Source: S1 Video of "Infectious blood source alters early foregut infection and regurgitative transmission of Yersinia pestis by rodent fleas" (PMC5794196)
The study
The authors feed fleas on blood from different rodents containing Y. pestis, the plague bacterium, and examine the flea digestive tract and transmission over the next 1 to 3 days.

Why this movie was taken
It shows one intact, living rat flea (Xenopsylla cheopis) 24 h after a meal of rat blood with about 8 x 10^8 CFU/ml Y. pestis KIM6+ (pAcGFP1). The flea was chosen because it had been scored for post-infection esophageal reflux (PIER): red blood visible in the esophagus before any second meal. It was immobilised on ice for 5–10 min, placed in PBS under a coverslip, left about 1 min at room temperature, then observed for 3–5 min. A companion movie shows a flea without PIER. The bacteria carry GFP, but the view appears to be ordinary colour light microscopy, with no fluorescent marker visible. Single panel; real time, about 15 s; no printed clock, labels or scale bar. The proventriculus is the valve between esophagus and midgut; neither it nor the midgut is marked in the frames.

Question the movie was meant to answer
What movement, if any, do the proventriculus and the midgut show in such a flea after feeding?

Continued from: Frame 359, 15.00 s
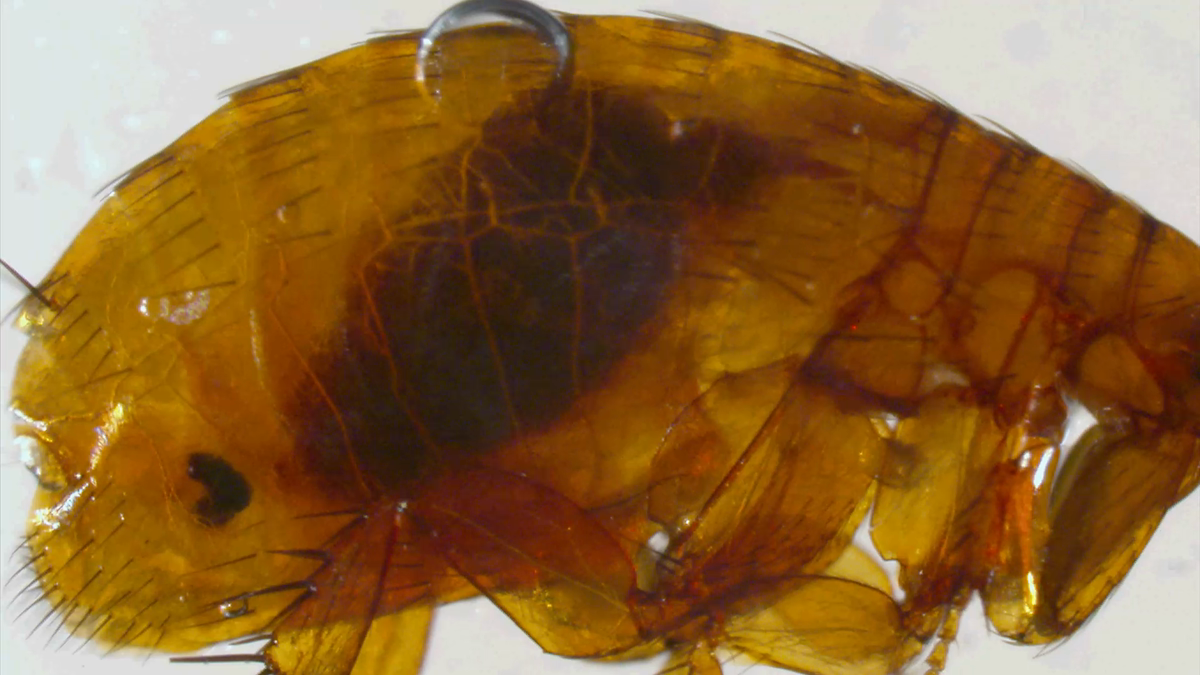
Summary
The flea's midgut is a muscular sac that holds and mixes the blood meal. Forward of it, the proventriculus should act as a one-way valve. The outer body and most overlying tracheae stay nearly still, so the movement is internal, most likely from gut muscle. The jump at 0.08 s is probably a break in the recording; later changes are smooth.

Rings of constriction recur. They form at mid-sac or farther forward, and most then travel toward the head, narrowing the dorsal and ventral margins together at about a quarter to a third of the sac's length per second. They pass the front lobe's shoulder at about 1.2, 2.85, 4.8, 7.3 and 10.4 s, with a weaker one near 13.0 s. This is reverse peristalsis. Blood refills the shoulder behind each ring, and some contractions also spread rearward (2.3–3.7 and about 7.3 s), so the meal is mixed as well as pushed. The gut is quiet at about 8.5–10.2 s and again after 11.3 s.

A slower sequence occurs three times. The rear end contracts (0.6, 6.75, 13.05 s), the meal gathers in the middle, and the forward extension swings ventrally by about its own width (1.0, 7.1, 13.9 s) as the front lobe rises.

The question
The movie answers the midgut half clearly. It moves vigorously, with recurring, mostly forward-travelling constrictions: compare the mid-sac waist at 2.14 s, the narrowed shoulder at 2.89 s and the refilled shoulder behind the ring at 3.73 s.

For the proventriculus the answer is more limited. Its likely site, in the extension ahead of the front lobe, shows no rhythmic beating. It makes three slow swings six to seven seconds apart, probably because the gut moves it, and its base swells as some waves arrive (3.73, 10.73 s). In the companion flea without reflux, the bulb just ahead of the midgut pulses about 21 times in 10.5 s, or twice a second; no pulsing at that rate stands out here. The authors' caption reports regular beating in 15 of 26 fleas without reflux, so lack of beating in one flea does not by itself indicate reflux. The valve is unmarked, and cuticle and dark contents could hide small movements, so I cannot call it still.

Dark contents run beyond a crossing trachea into the thorax throughout, which fits the reflux score. I saw no fresh reflux: the apparent break in this line (0.92, 7.12 s) is the stationary trachea in front of the moving tube.

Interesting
1. The constrictions often start mid-sac and mostly run forward. In the companion flea, two start at the front and run rearward, and one starts at the rear and meets another mid-sac. Forward waves could press bacteria toward the valve, but whether this seeds it is disputed (PMC7185726). I am confident of the direction in this clip, but one flea of each kind cannot link it to reflux. Kymographs from many fleas, with GFP imaging of the bacteria, would test it.

2. Rear contraction leads each extension swing by about 0.3–0.9 s. Longitudinal muscle shortening, or the filling front lobe levering the tube, could cause the swing. The notch between lobe and base persists and deepens with each swing (0.92, 7.12 s), so it may mark the junction. I am confident of the order, unsure of the cause; muscle staining and longer recordings would help.

3. The spermatheca shifts toward the midgut at about 0.45, 6.7 and 11.2–12.0 s. The first two accompany contraction of the midgut's rear end, but the third and largest precedes it. Tugging by the gut or its own tract could act. I am sure it moves, unsure why; tracking it beside the hindgut, and in unfed females, would separate these.

